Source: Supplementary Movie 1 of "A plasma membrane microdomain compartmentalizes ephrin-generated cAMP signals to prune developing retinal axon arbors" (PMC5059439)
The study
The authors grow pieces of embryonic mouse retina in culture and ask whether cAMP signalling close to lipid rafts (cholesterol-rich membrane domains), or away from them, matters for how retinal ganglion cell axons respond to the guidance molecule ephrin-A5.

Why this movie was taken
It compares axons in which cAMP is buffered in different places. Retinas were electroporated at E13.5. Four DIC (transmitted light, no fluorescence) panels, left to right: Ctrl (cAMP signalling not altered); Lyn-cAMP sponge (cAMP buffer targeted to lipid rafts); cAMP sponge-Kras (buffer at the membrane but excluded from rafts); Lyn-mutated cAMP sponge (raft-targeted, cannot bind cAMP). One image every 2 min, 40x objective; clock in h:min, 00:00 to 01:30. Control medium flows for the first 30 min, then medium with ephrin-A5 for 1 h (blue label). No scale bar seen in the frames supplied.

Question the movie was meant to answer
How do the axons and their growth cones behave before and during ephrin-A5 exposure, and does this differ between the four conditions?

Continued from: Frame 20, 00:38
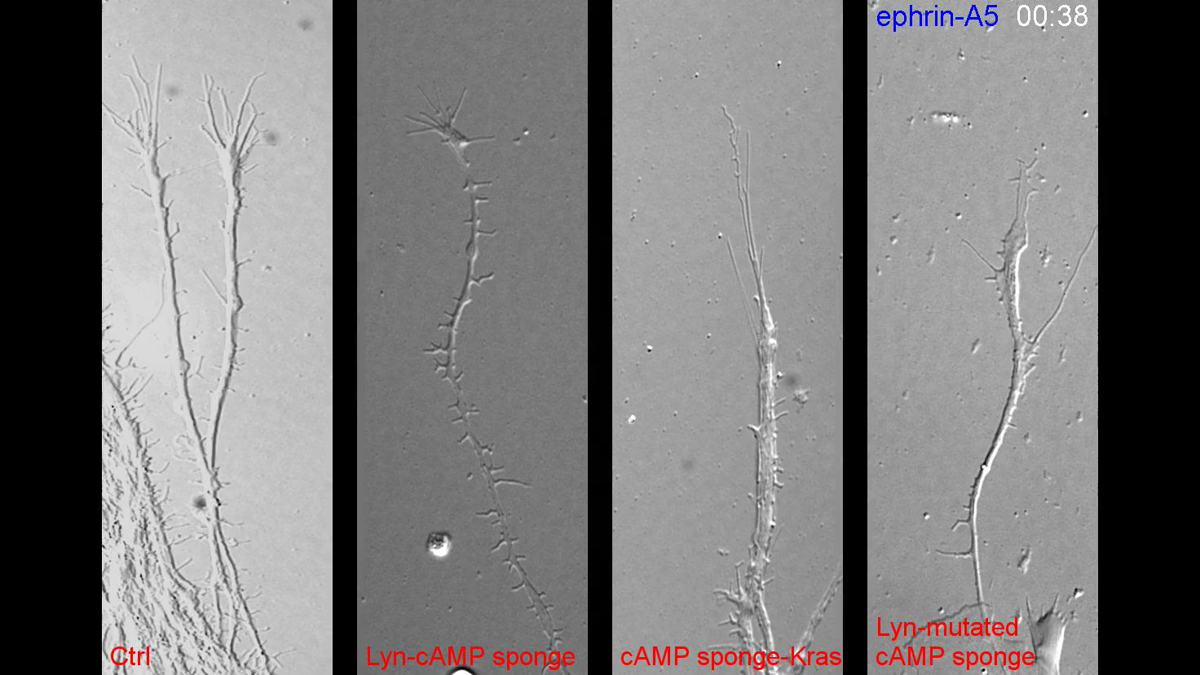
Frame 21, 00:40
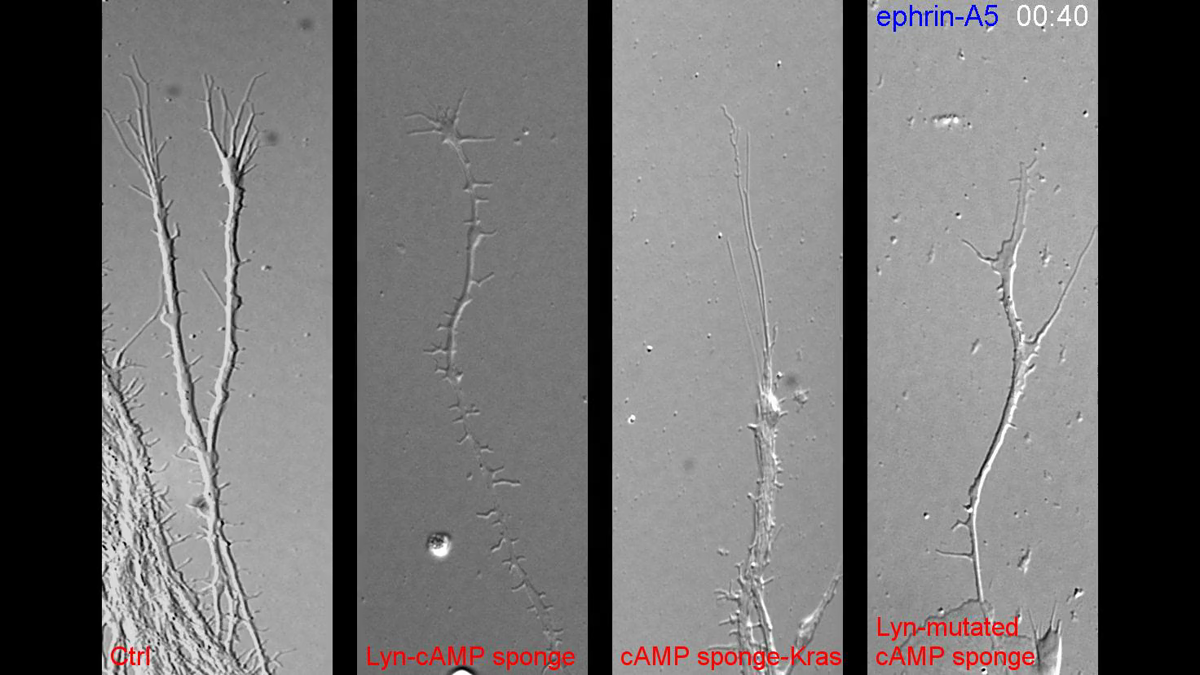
Ephrin-A5 keeps pulling back every axon except the Lyn-sponge axon. The thick end of the Kras axon recoils again, gathering into a compact swelling and leaving long, bare retraction fibres whose far tips stay put. Its recoil was therefore not brief, as I wrote at 00:38, but comes in steps. Probably actomyosin tension hauls the core back while the most adherent membrane remains stuck.

In the mutated-sponge axon, the swollen front drains and thins as cytoplasm probably shifts rearward, leaving a slender strand and a forked side process. The control growth cones collapse more gently: their necks slip back a little while filopodial tips hold their places, so the filopodia are starting to resemble retraction fibres. The thread between them is gone.

The Lyn-sponge tip keeps its ground and even edges forward, with a small ruffled centre, though its long forward filopodia are fewer. It is thus not unresponsive, but its resistance to withdrawal now looks more convincing, in this one axon.

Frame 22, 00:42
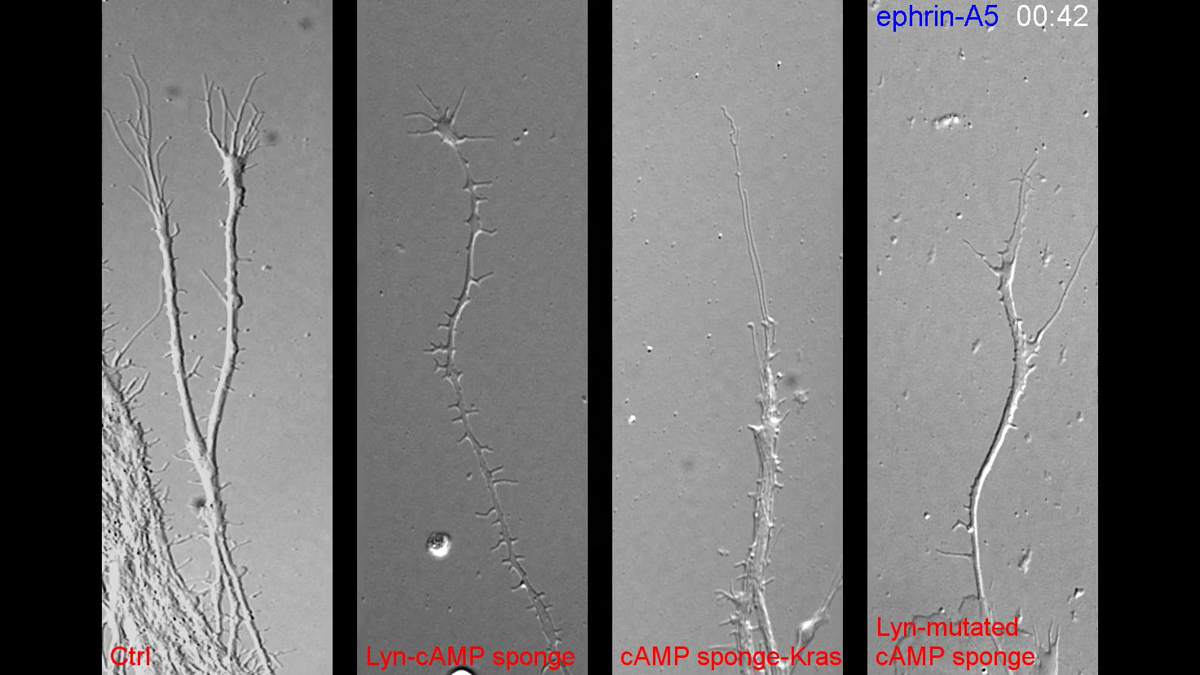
Ephrin-A5 withdrawal now shows in the left control axon too: its thick end slips back about twice as far as its growth cone advanced in two minutes before ephrin-A5, while its filopodial tips stay fixed. The filopodia ahead of it therefore lengthen passively, as retraction fibres do. The right control axon hardly moves and ends in a blunt knob, so two axons side by side in one dish retreat at different times. A forked filopodium appears on the left control shaft, so ephrin-A5 has not stopped actin assembly there.

In the Kras axon, the bright swelling slips back and disperses. One retraction fibre disappears and another shortens from its far end, but the longest still reaches the old tip position, so adhesions are probably failing one by one. Short processes now project from the thick end, though renewed growth cannot be distinguished from recoiling strands. A neighbouring process gathers into a swelling behind a thin strand, suggesting it is withdrawing too.

The mutated-sponge axon thins further toward its tip. The Lyn-sponge growth cone stays put with a compact centre and radial filopodia, extending its resistance to withdrawal.

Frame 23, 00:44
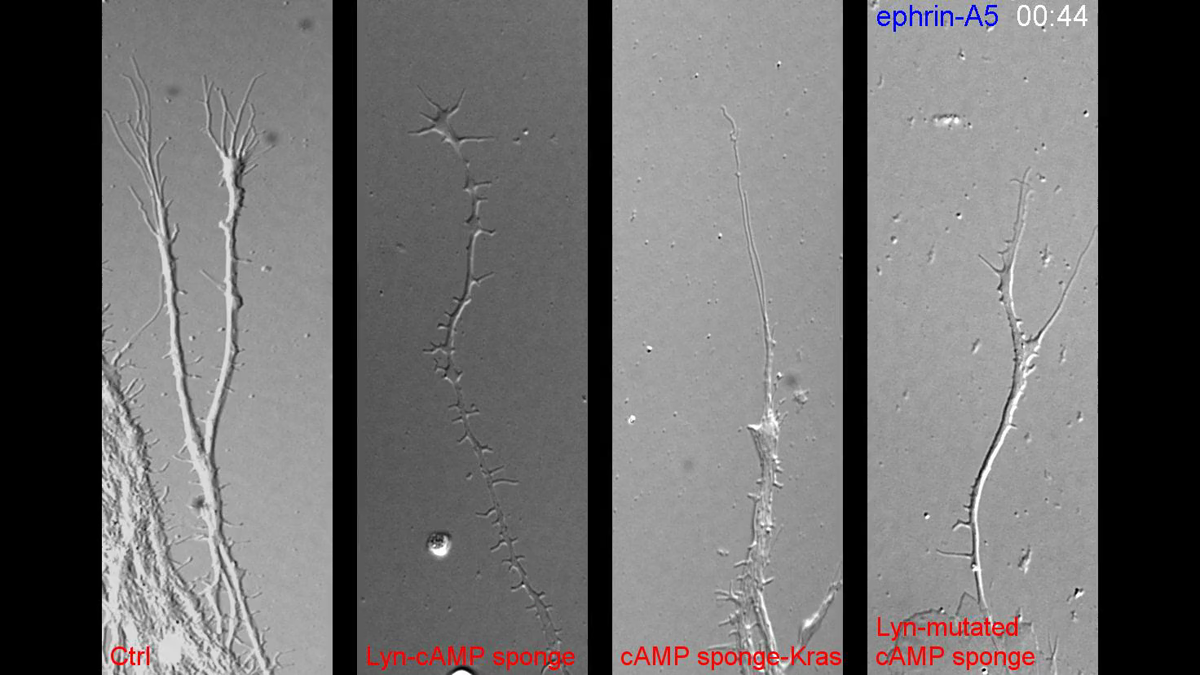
Ephrin-A5 drives another recoil step in the Kras axon, while the other axons change little. Its thick end draws back well down the shaft and gathers into a broad, ragged front. The short processes that projected from it at 00:42 have gone, so they were probably recoiling strands rather than renewed growth. The longest retraction fibre still reaches the old tip position and is now longer, as expected if actomyosin tension pulls the core back while the most distal adhesion holds. The pause at 00:42 was therefore only a break between steps.

The mutated-sponge axon loses slightly more of its thin distal strand, and its forked side process shortens, which suggests slow loss of remaining attachments rather than fresh recoil. Both control growth cones stay collapsed but anchored by their fixed filopodial tips, with no further clear withdrawal.

The Lyn-sponge growth cone holds its position and rearranges its radial filopodia around a slightly broader centre. Its shaft filopodia also largely persist, so this axon still resists withdrawal 14 minutes into ephrin-A5.

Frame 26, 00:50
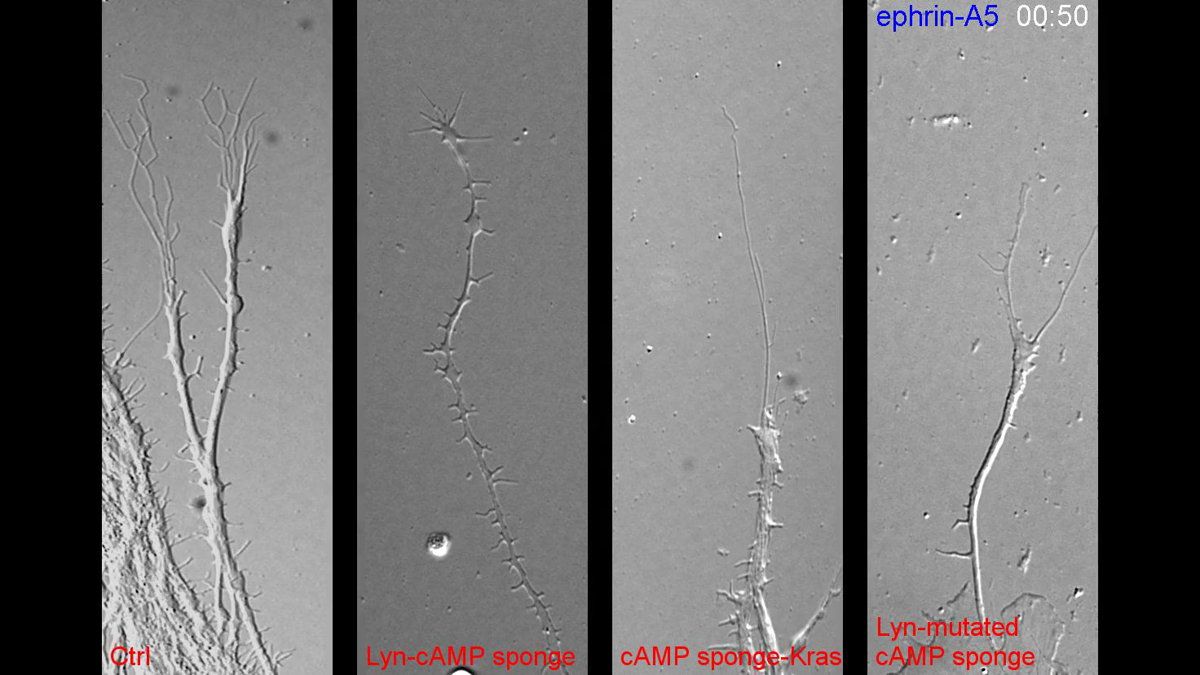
Ephrin-A5 withdrawal now involves both control axons. The right axon's blunt end begins to slip back gradually, while the left one, after a lull, recoils mainly in the last two minutes. Both leave long, thin strands whose far ends barely move. This confirms that the former filopodia now act as retraction fibres; some become kinked, probably as tension in them is lost unevenly. A new side protrusion on the left shaft shows that actin can still assemble behind a withdrawing tip.

The mutated-sponge axon recoils again: its core drains back to the fork, where a small membrane web collects, leaving the distal branch a mere thread. The Kras axon pauses at its thick end, still tethered to the old tip by its longest fibre.

The Lyn-sponge growth cone alone keeps its position and radial filopodia. Behind it, thin membrane webs now span neighbouring shaft filopodia at two places, probably by local actin assembly or by membrane held between adhesions. With both controls now retreating, a need for raft cAMP signalling looks more likely, though this is still one axon.

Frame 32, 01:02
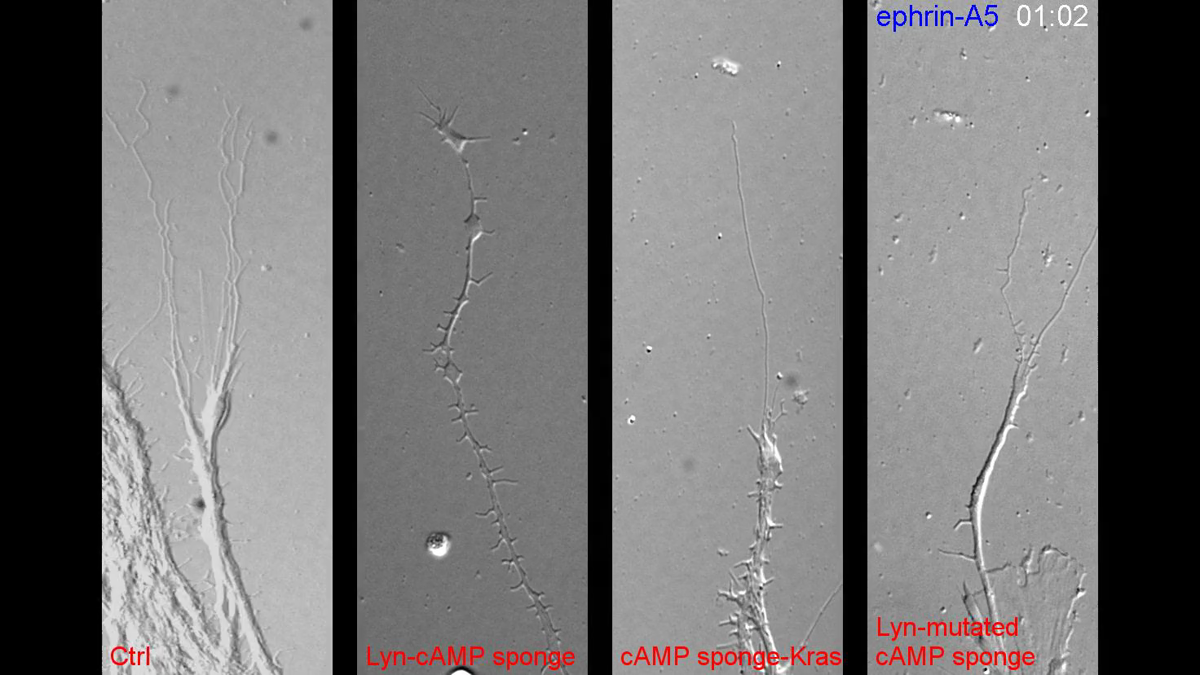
Ephrin-A5 now drives both control axons into sustained withdrawal. The right axon's swollen end slides back fairly steadily, while the left one moves more slowly; both end near the fork where their shafts meet. This fits continuing actomyosin contraction carrying cytoplasm back along the shaft. The fibres left ahead stay anchored at their far ends, and some converge. A side filopodium on the right axon keeps its tip fixed while its base slips back, becoming a long retraction fibre. Side protrusions can thus lengthen passively, so I was too quick at 00:50 to read one as new actin assembly.

The Kras axon's thick end nearly stalls and its fibre shortens slightly, but its neighbour drains to a thread. The mutated-sponge axon loses its small web at the fork as its distal branch thins. Nearby, a broad lamella, probably of a non-neuronal cell, spreads, so protrusion is not suppressed everywhere.

The Lyn-sponge growth cone becomes more compact, with fewer filopodia and a thinner neck, yet shifts back only slightly. The two webs along its shaft fill out and gain sharp edges, so membrane is still rearranging behind the shrinking tip. Raft buffering may therefore spare this axon from withdrawal without abolishing remodelling.

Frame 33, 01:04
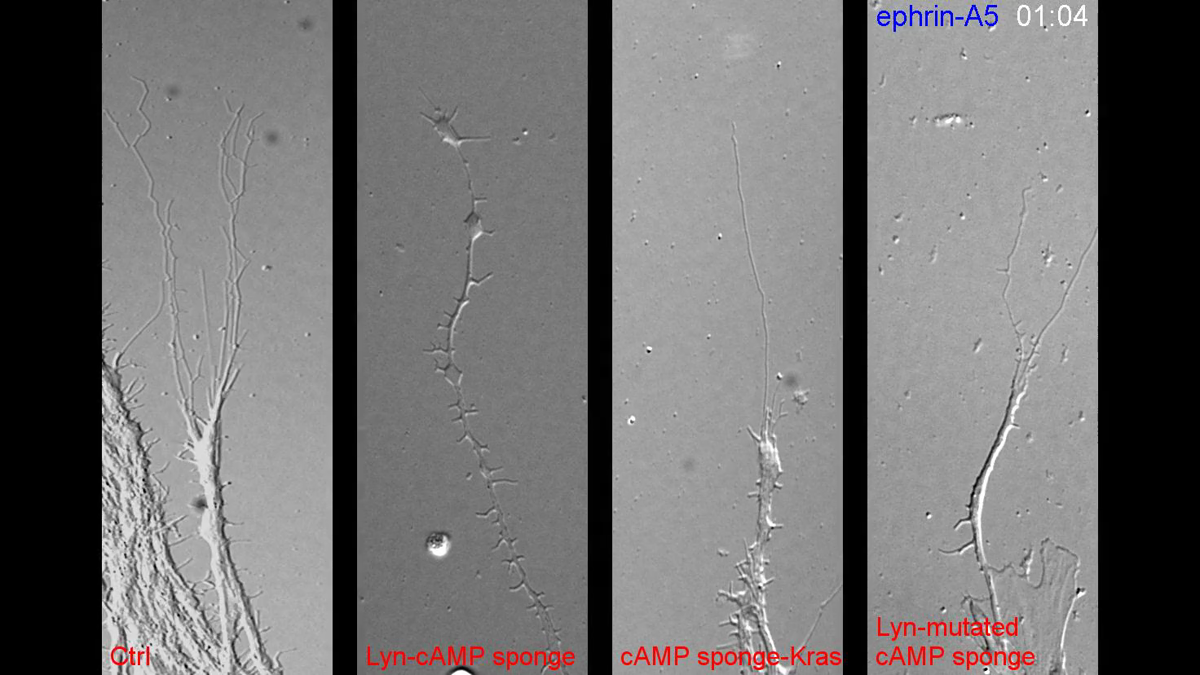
Ephrin-A5 continues to draw the control axons' cytoplasm back, and their swollen ends now gather at the fork where the two shafts meet. The right axon's thick end slips into this junction, and the left shaft just ahead of it thins, while the fibres' far ends hardly move. Contraction is therefore still emptying the shafts rather than freeing their distal attachments. The crisper fibres and side filopodia probably reflect sharper focus, not renewed protrusion.

The Lyn-sponge growth cone stays compact but edges slightly forward, with several filopodia still spread. Its small rearward shift by 01:02 was thus not the start of sustained withdrawal, which supports this axon being spared 34 minutes into ephrin-A5.

The Kras axon stays stalled, tethered by its long fibre, and the mutated-sponge axon changes little. Next to the latter, the presumed non-neuronal lamella pulls in part of its edge, leaving a deep notch, so its spreading was transient; ephrin-A5 need not be the cause.

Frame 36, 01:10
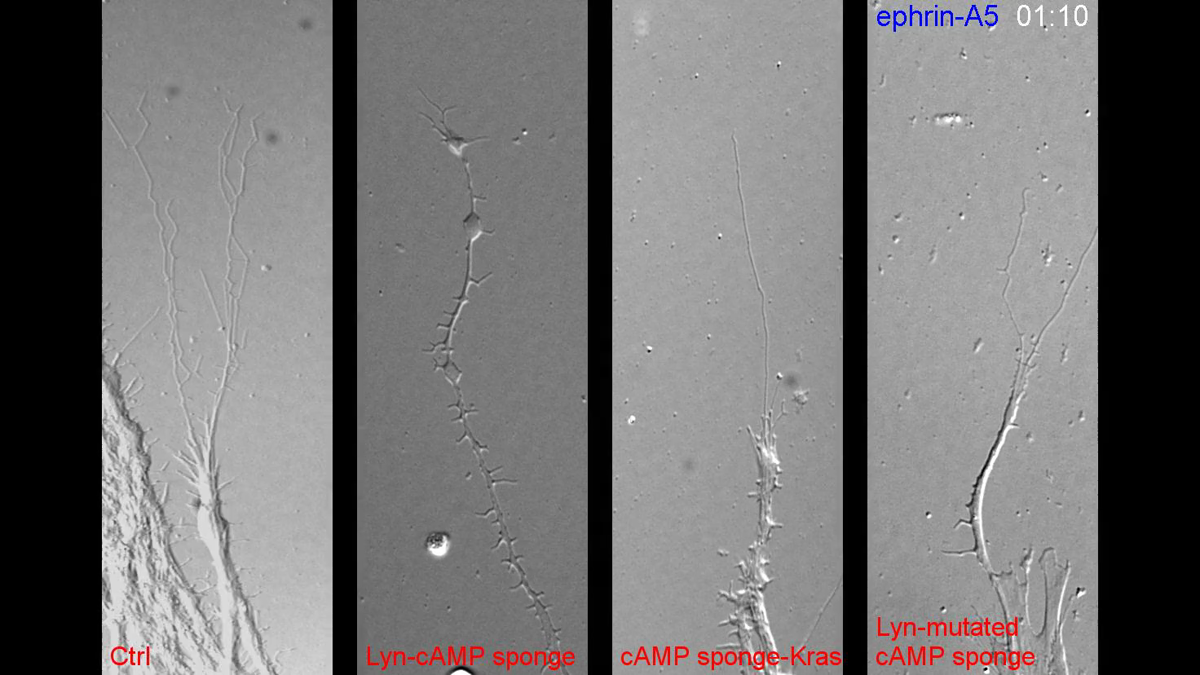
Ephrin-A5 withdrawal in the control axons now passes the fork. The swollen end moves steadily down the joined shafts, and its former front frays into a fan of thin strands, so contraction is probably still drawing cytoplasm rearward. Most fibres ahead keep their distal positions, although the left one loses a little of its tip. The side process anchored on the neighbouring bundle thins and parts from the left shaft while staying attached to the bundle; here the link to the emptied shaft fails before the outer adhesion.

The Lyn-sponge growth cone's core condenses and slips back slightly, and its forward filopodia lengthen only from their bases: their tips stay where they were at 01:04. They are thus being drawn out between fixed tip adhesions and a receding core, a small version of what made the controls' retraction fibres. A contractile response probably exists here too, but it shifts the core by much less than a growth cone's length, and the shaft behind holds after 40 minutes of ephrin-A5.

The Kras thick end recedes slightly and frays, and its long fibre shortens a little at the tip. The mutated-sponge axon barely changes, while the lamella beside it retracts between its anchored edges into finger-like projections.

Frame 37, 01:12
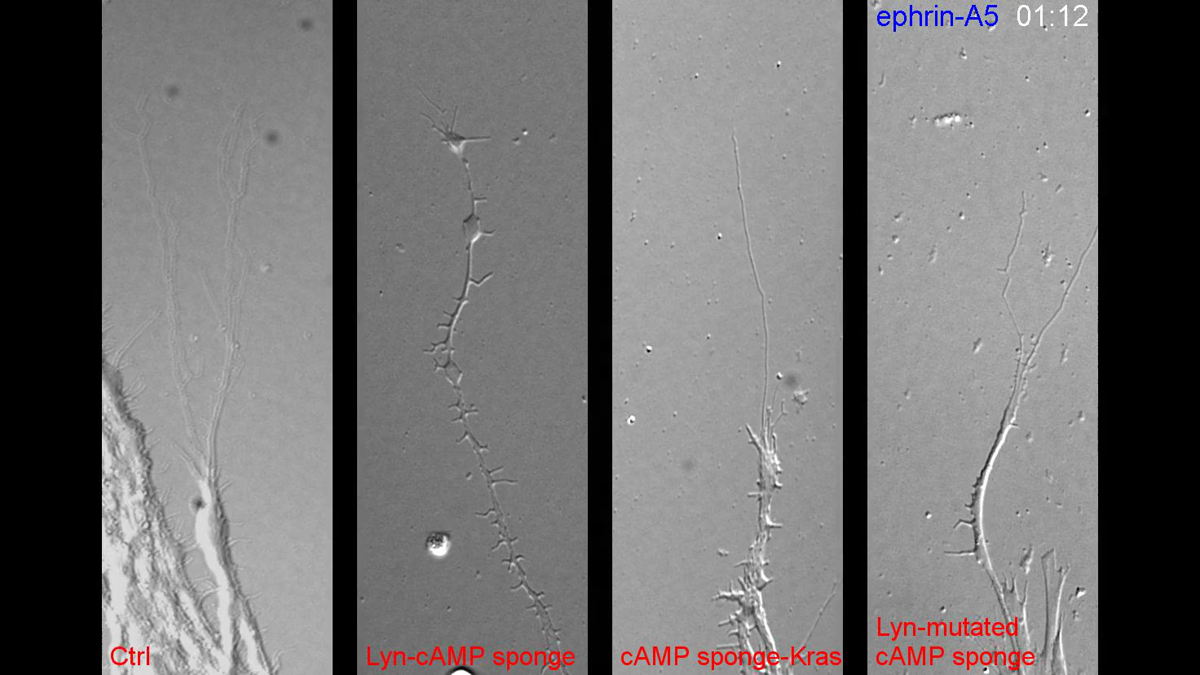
Ephrin-A5 causes no clear new withdrawal over these two minutes, so the axons remain in the states they had reached. The control axons' swollen end sits about where it was on the joined shafts. Their fibres and the strands fanning from that end look fainter mainly because focus has shifted, so this cannot be read as detachment; the fibres still trace the same paths to nearly the same far ends.

The Lyn-sponge growth cone holds its ground and keeps its forward filopodia, while its sideways filopodium becomes more distinct. It is still remodelling without pulling back, so its slip by 01:10 has not, so far, become a retreat.

The Kras axon's frayed end and long fibre stay in place, probably with contraction and remaining adhesion near balance. The mutated-sponge axon's distal thread loses its hooked tip, a slight loss at most. Beside it, the presumed non-neuronal lamella keeps withdrawing, its finger-like projections narrowing as the membrane between them clears.

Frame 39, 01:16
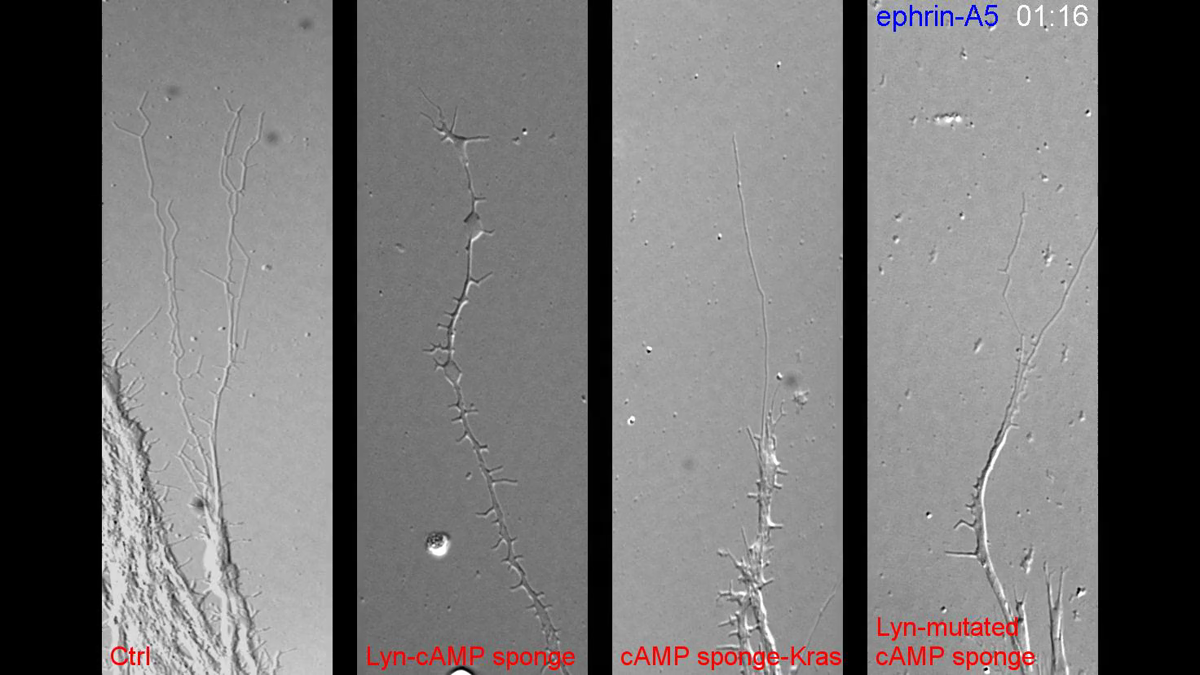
Ephrin-A5 withdrawal resumes in the control and mutated-sponge axons after the brief lull at 01:12. The control swollen end slips farther down the joined shafts, lengthening the bare strands ahead of it. Restored focus confirms that the fibres had not detached. Along the emptied right shaft, neighbouring strands merge progressively forward, and a side fibre keeps its tip fixed while its base slides outward along the shaft. This looks like zippering, probably through membrane adhesion and residual tension, rather than growth.

The mutated-sponge axon's thick core drains a little more, with no clear change in its distal thread, while the lamella beside it shrinks further to narrow fingers. The Kras thick end changes its outline but shifts very little, and its long fibre barely shortens, so contraction and adhesion there still look near balance.

The Lyn-sponge growth cone keeps its ground: its compact centre flattens and shifts slightly forward among persistent filopodia. It still remodels without withdrawing, 46 minutes into ephrin-A5.

